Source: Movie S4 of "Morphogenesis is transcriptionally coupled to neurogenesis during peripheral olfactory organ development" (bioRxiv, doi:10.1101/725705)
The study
The authors film the forming olfactory organ in living zebrafish embryos and track single cells, to test whether Neurog1, a transcription factor needed for neurogenesis there, also plays a part in shaping the organ.

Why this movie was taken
It is the mutant counterpart of a control tracking movie. The embryo is a neurog1 hi1059 mutant carrying Tg(-8.4neurog1:gfp); green marks neurog1:GFP+ cells, including early olfactory neurons (EON) and their progenitors. Cells were tracked by H2B-RFP-labelled nuclei. Confocal stacks every 7 min, from 12 to about 27 hours post-fertilisation (hpf); printed clock 0:00:00 to 14:49:60. Scale bar 40 µm. Six successive parts, so the clock may restart: acquisition; tracking of anterior, middle and posterior EON; all tracks combined; a still of the tracks. Magenta marks early migration (12-18 hpf); grey is used for the late phase (18-27 hpf) in the paper's plots. The meaning of the white track segments and the movie's orientation are not stated.

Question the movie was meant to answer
How do individual EON from the anterior, middle and posterior regions move in an embryo lacking Neurog1 function?

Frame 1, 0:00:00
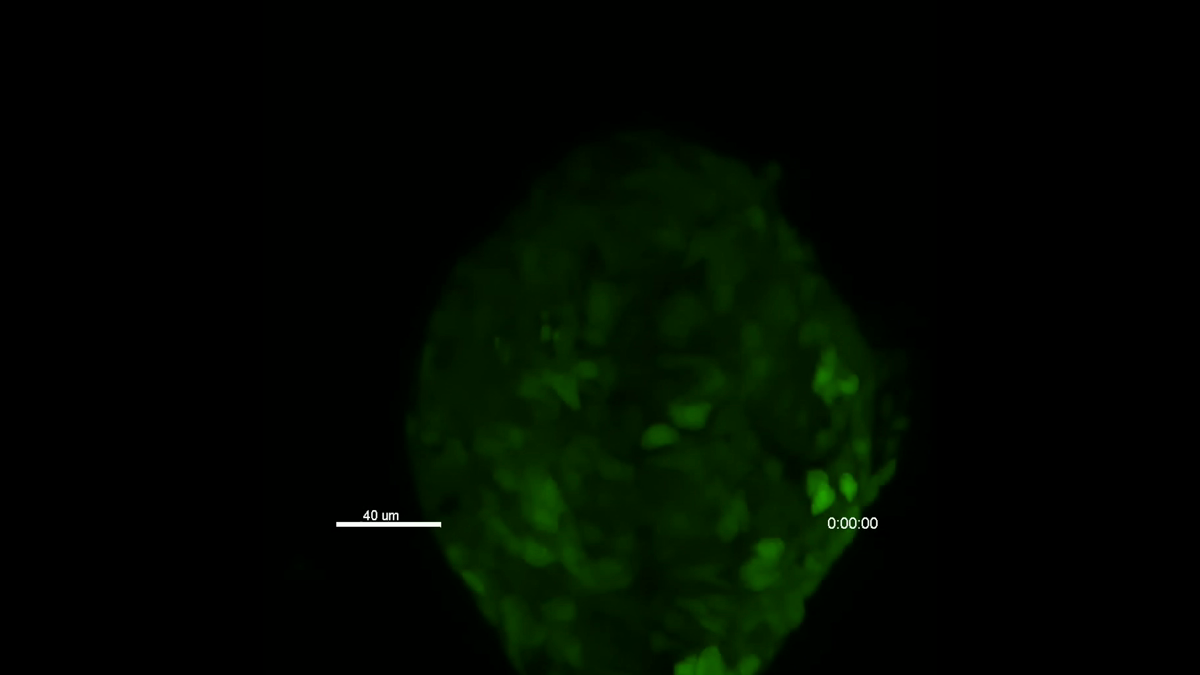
The forming head of a zebrafish embryo at about 12 hpf contains the cells that will build the paired olfactory organs. In wild-type embryos, olfactory progenitors begin as an elongated domain along each side of the anterior neural plate, and early olfactory neurons (EON) then converge along the anteroposterior axis into a compact placode on each side. Neurog1 drives neurogenesis here, and earlier work links this morphogenesis to Cxcl12/Cxcr4 chemokine guidance. The experiment asks whether EON still find their way when Neurog1 is non-functional, and whether anterior, middle and posterior cells are affected alike.

The reporter shows that the neurog1 regulatory sequence can be active without functional Neurog1 protein, so GFP marks cells that engaged this programme, not proof that they become neurons. At this moment the system is still unassembled: brighter cells lie singly or in small groups along both flanks, with two isolated ones nearer the middle, amid weakly expressing tissue, and no compact paired placodes are visible. This dispersion probably reflects the early stage as much as the mutation. Because neurog1 also acts in other neural and placodal progenitors, GFP alone cannot identify the EON; the nuclear tracks must do that, and no movement can be judged yet.

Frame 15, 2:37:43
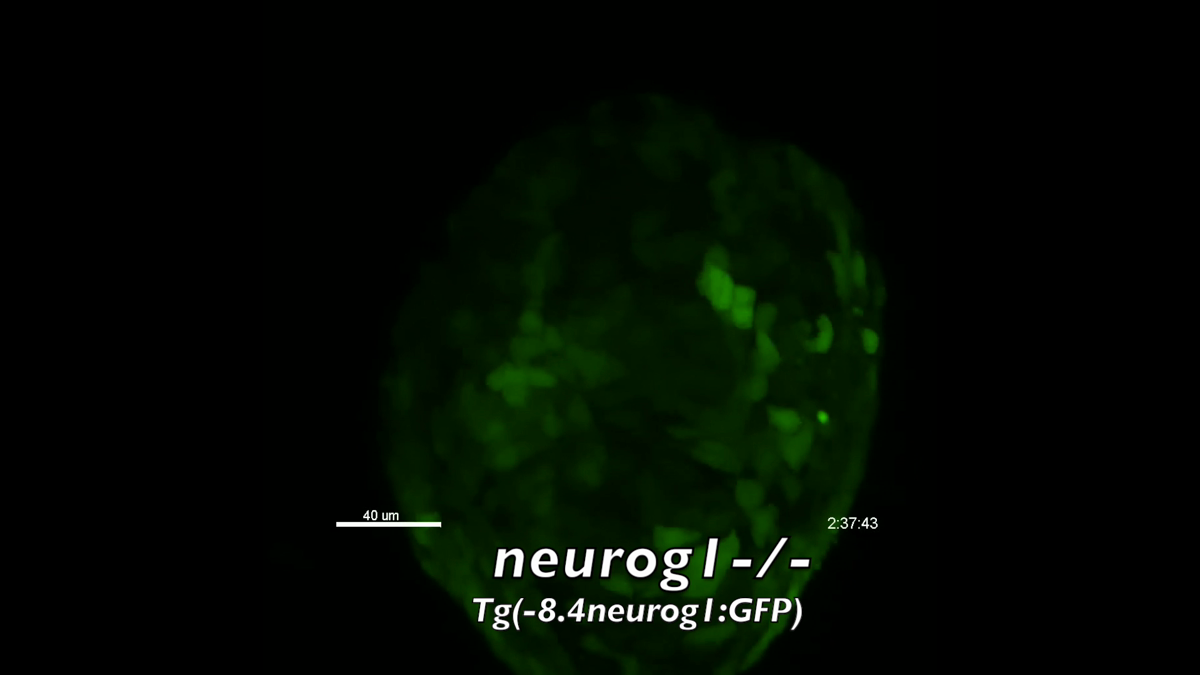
Without functional Neurog1, reporter-positive cells can still move and come together. The two bright cells near the middle elongate, travel along the head and shift sideways over about 2.5 h. They end in a tight group at one end of a curved row of GFP+ cells on the nearer flank. The opposite flank's cells also shift the same way along the head as a looser group, so much of the displacement is probably shared tissue flow, growth or drift. The sideways shift is the better sign of cell rearrangement. These cells are not confirmed EON, and whether chemokine guidance steers them cannot be read here.

Some cells are also lost. On that same flank, bright cells give way to a cluster of small round GFP+ bodies by about 56 min, and few remain by the end. This looks like apoptosis and clearance, though without a control or death marker it cannot be blamed on the mutation.

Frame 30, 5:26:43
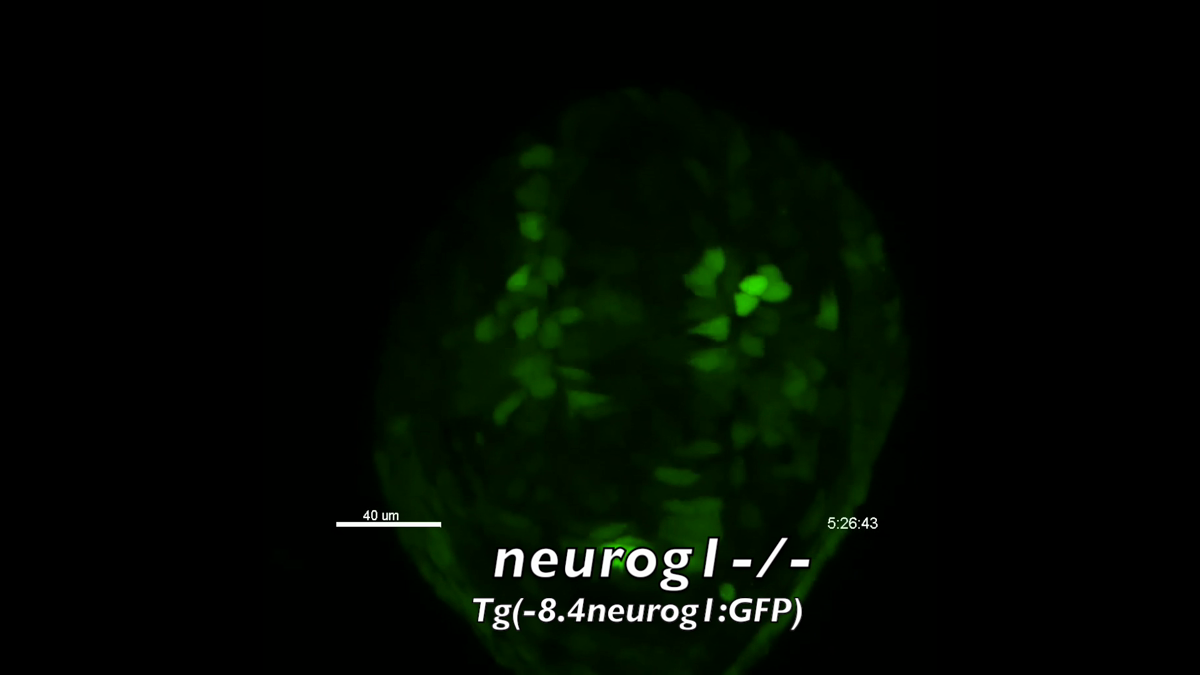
Without functional Neurog1, more cells switch on the neurog1 reporter, but they do not gather into a compact placode. On the flank opposite the bright group, diffuse weak signal resolves from about 3.5 h into discrete GFP+ cells, which at about 17.5 hpf still form a file roughly 100 µm long. Its cells hold nearly the same positions over the last 80 min, so the file grows more by new expression than by travel.

The bright group moves only a few micrometres and loosens, so the tight cluster noted earlier did not last. Its lower bright part becomes two distinct cells, possibly by division. This may be impaired convergence, but the control and tracks must decide.

Tapered cells pointing toward the midline light up on both sides; their shape suggests neuroepithelial progenitors rather than EON. Small round bodies also appear on the opposite flank: one or two within the file at about 3.7–4 h, fading by 4.3 h, then a small cluster beside its rear end at about 4.3–4.7 h, mostly gone by 5.4 h. This is consistent with cell death and clearance on both sides.

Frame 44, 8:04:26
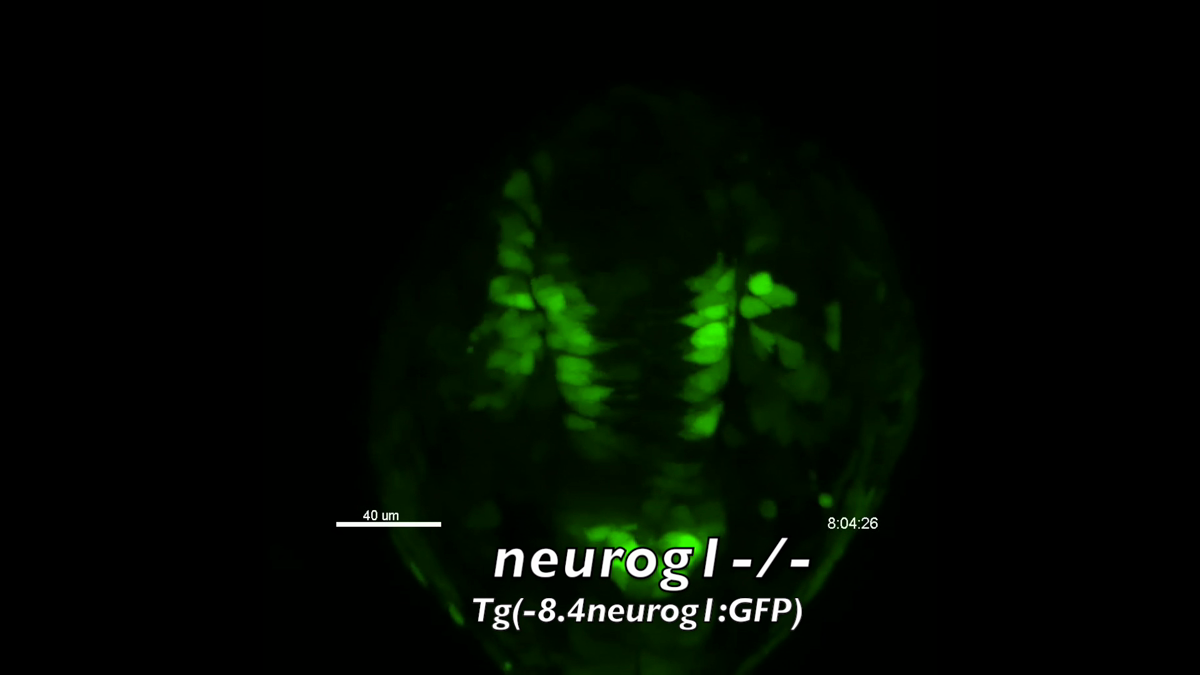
The brain next to the olfactory cells is now switching on the neurog1 programme strongly, so the reporter shows neurogenesis starting there without needing functional Neurog1. A few weak tapered cells on each side become a nearly continuous, brighter column by about 7.7 h. Their bodies line the outer edge and their tips point to the midline, as expected of forebrain progenitors or newborn neurons with apical processes. On one side some tips shorten by 8 h, possibly apical detachment.

A dark gap now separates each column from the lateral GFP+ cells, probably the brain–placode boundary; some inner cells I earlier counted in the file likely belong to the brain.

Lateral to the gap, the probable olfactory file shortens from about 100 to 85 µm, its far-end cell moving inward roughly 10 µm while other cells brighten and pack together. Partial convergence therefore continues at about 20 hpf, though late and incomplete. The opposite bright group barely moves as weaker neighbours become distinct, leaving the two sides unequal.

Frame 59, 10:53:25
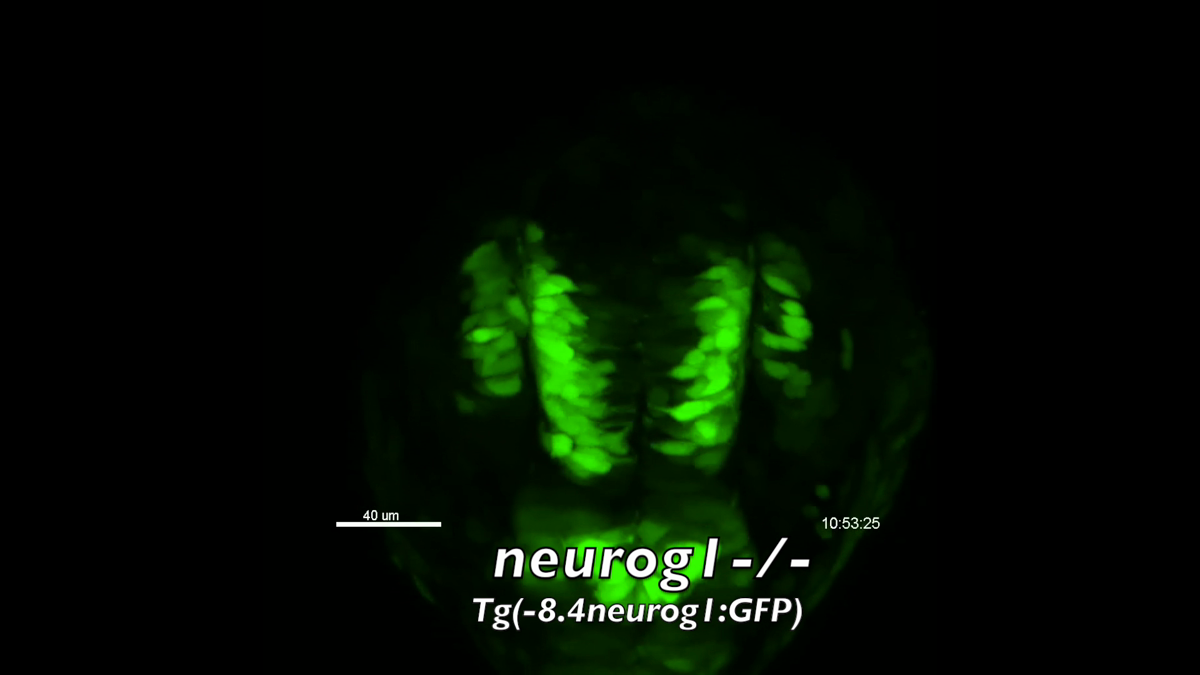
The early olfactory cell file is now compacting in earnest without Neurog1 function. Its far end advances fairly steadily by about 25 µm in 2.8 h while the opposite end stays put, so the file shortens from about 85 to 60 µm and thickens. The neighbouring brain column does not retreat with it, which argues for real convergence rather than drift. Across the brain, the bright group travels roughly 15 µm along the head and spreads laterally, and weaker neighbours become distinct, elongated cells. My earlier reading of two unequal sides no longer holds: two fairly matched clusters now flank the brain. This hints at delay rather than a complete block, perhaps because later-arising cells or a parallel programme compensates, though only the control and tracks can test that.

In the brain, the columns brighten, lengthen and become several cells deep. Cell bodies crowd the outer edge, consistent with newborn neurons accumulating basally, while tapered cells still reach toward the midline, so progenitors probably remain.

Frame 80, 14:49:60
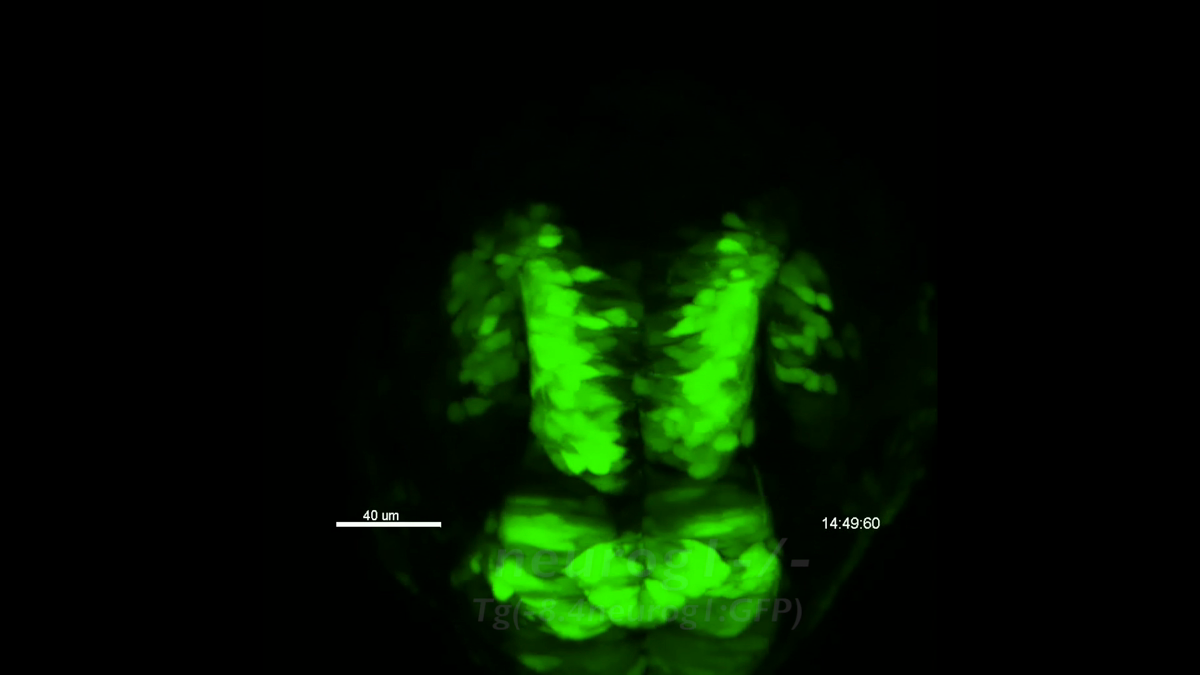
Without Neurog1 function, the early olfactory clusters stop shortening as GFP outlines them from about 23 to 27 hpf. They keep roughly their previous lengths, about 60 µm on one side and 50 µm on the other, and a small trailing group stays put at the end of one cluster. The outline cannot show whether single cells still rearrange inside. The cells become slimmer and more obliquely aligned as both clusters shift 5–10 µm outward, partly carried by the widening brain. The elongation may mark neuronal differentiation, but no axons are clear here.

Small GFP+ cells gather at the far end of each brain column and partly bridge the dark gap to the clusters. One is already there on one side at the start of this interval, and they become obvious on both sides from about 12.5 h. They could be late-arising olfactory cells or forebrain neurons; without tracks I cannot tell.

The forebrain columns thicken and fill toward the midline. The adjacent brain region brightens strongly in transversely elongated cells, suggesting a later wave of progenitors and newborn neurons, although the fading title exaggerates its growth.

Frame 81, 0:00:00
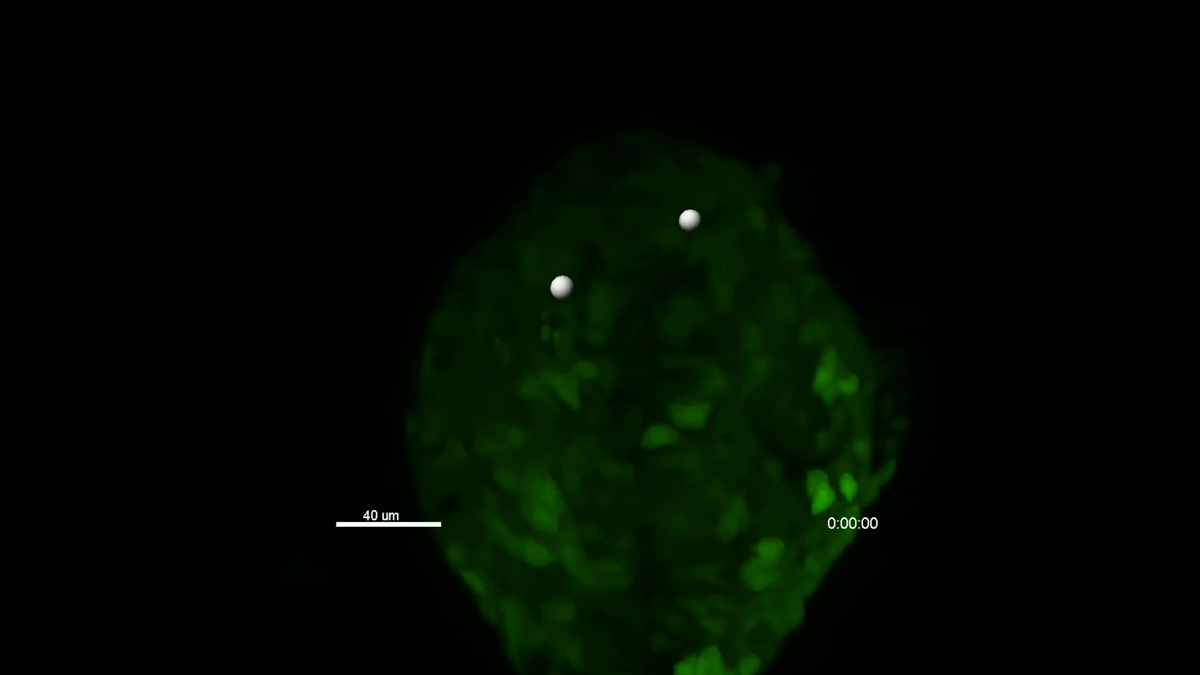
Two anterior early olfactory neurons, or their precursors, begin near the front of the forming head, one on each side of the midline. The clock has restarted, returning the same mutant to about 12 hpf with these cells now marked by following their nuclei.

Both marked cells lie in very weakly expressing tissue, ahead of the two bright near-midline cells and apart from the bright flank groups. Cells that will be scored as EON have therefore probably not yet accumulated much GFP, which supports my earlier idea that the files grow partly by new expression. It also means that the bright cells I followed from the start are a poor guide to anterior EON movement.

The marked cells start about 55 µm apart. To join the clusters beside the brain they would have to move outward, and perhaps backward, but no track is visible yet, so convergence remains untested.

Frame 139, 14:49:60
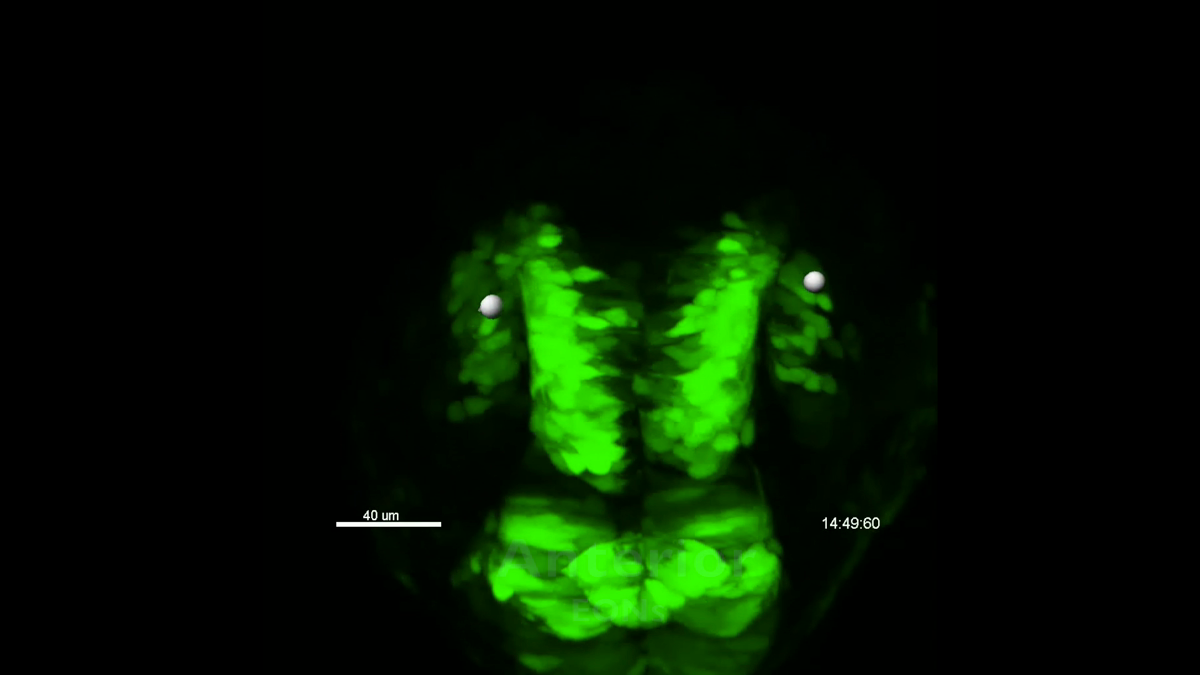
Without Neurog1 function, anterior early olfactory neurons still converge, but late. Both marked cells first travel about 33–47 µm forward with the surrounding head tissue, mainly in the first 2.5 h, so this is probably shared flow. They then hold their place until about 6 h (18 hpf), when both turn and move backward and outward to join the clusters beside the brain. They retreat roughly 55 µm while their separation doubles to about 120 µm. The front of the brain column does not retreat with them, which strongly supports active convergence over drift. The outward part is less telling: in wild-type placodes, convergence along the brain is active but lateral displacement is mainly passive [PMC5561127].

Most directed travel thus falls after 18 hpf, supporting a delay rather than a block, since wild-type EON are described as completing their initial migration between 12 and 18 hpf [PMC10463262]. A delayed guidance response is possible, but the tracks cannot show the cause.

One cell starts in nearly dark tissue and enters the GFP+ cluster only late, so cell arrival also helps build it. After 12.3 h one cell nearly stops, but the other still moves about 14 µm outward and backward, so single cells keep rearranging inside a cluster whose outline hardly changes.

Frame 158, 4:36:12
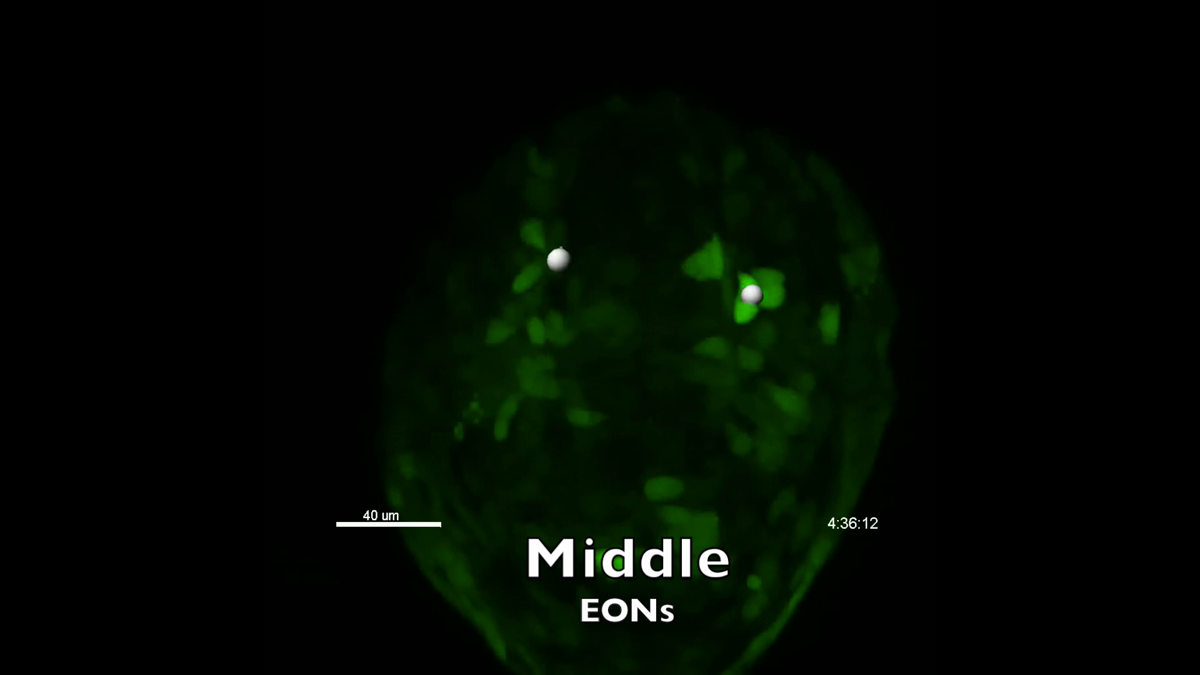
Without functional Neurog1, the middle early olfactory neurons, or their precursors, are carried forward and then halt, with little active convergence by about 16.6 hpf. This is the same embryo replayed with one cell marked per side. Both advance about 50–60 µm, fastest at roughly 25 µm/h between 1 and 2 h, and have nearly stopped by 3.5 h. One has already slipped back about 5 µm after 4.1 h. The unmarked bright cells near the midline advance much as far at the same time, so this again looks like shared head-tissue flow, as for the anterior cells. The marked pair's sideways separation grows only from about 60 to 75 µm.

The cells differ in reporter state. One stays dim beside the front of the sparse GFP+ file. The other starts in weak tissue and, from about 1.7 h, travels over a cell that brightens steadily. The bright group I called unconfirmed therefore probably includes an EON, though overlap in depth could mislead. Both still lie inward of the later clusters, so outward travel must come later. The pause fits delayed guidance, but also simply flow ending.

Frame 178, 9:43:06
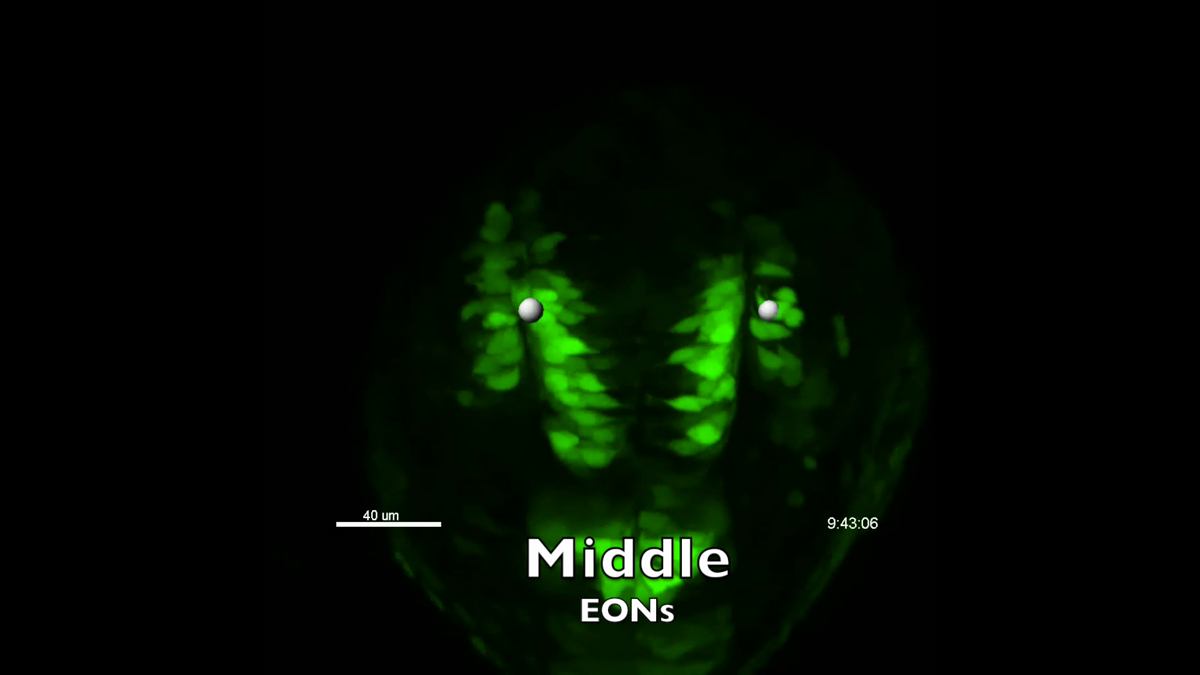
Without functional Neurog1, the middle early olfactory neurons turn back and outward, but they travel less than the anterior ones. One cell moves backward about 9 µm by 6.6 h, pauses for about an hour, then resumes at roughly 6 µm/h after 7.7 h, ending about 19 µm further back and 10 µm further out. Its partner edges forward, holds its place until about 7.7 h, then retreats about 9 µm. The fronts of the brain columns do not retreat with them, so the backward movement is probably convergence toward the forming clusters. The outward part is less telling, because the brain columns' outer edges also spread. A shorter path fits cells starting nearer the assembly point. The unequal starts, one earlier than the anterior cells and one later, argue against a single switch for all EON.

At about 21.7 hpf one cell still hugs the brain–placode boundary, inward of its cluster. Its partner remains over the bright cell it has accompanied since early on, so this EON itself probably expresses the reporter strongly.

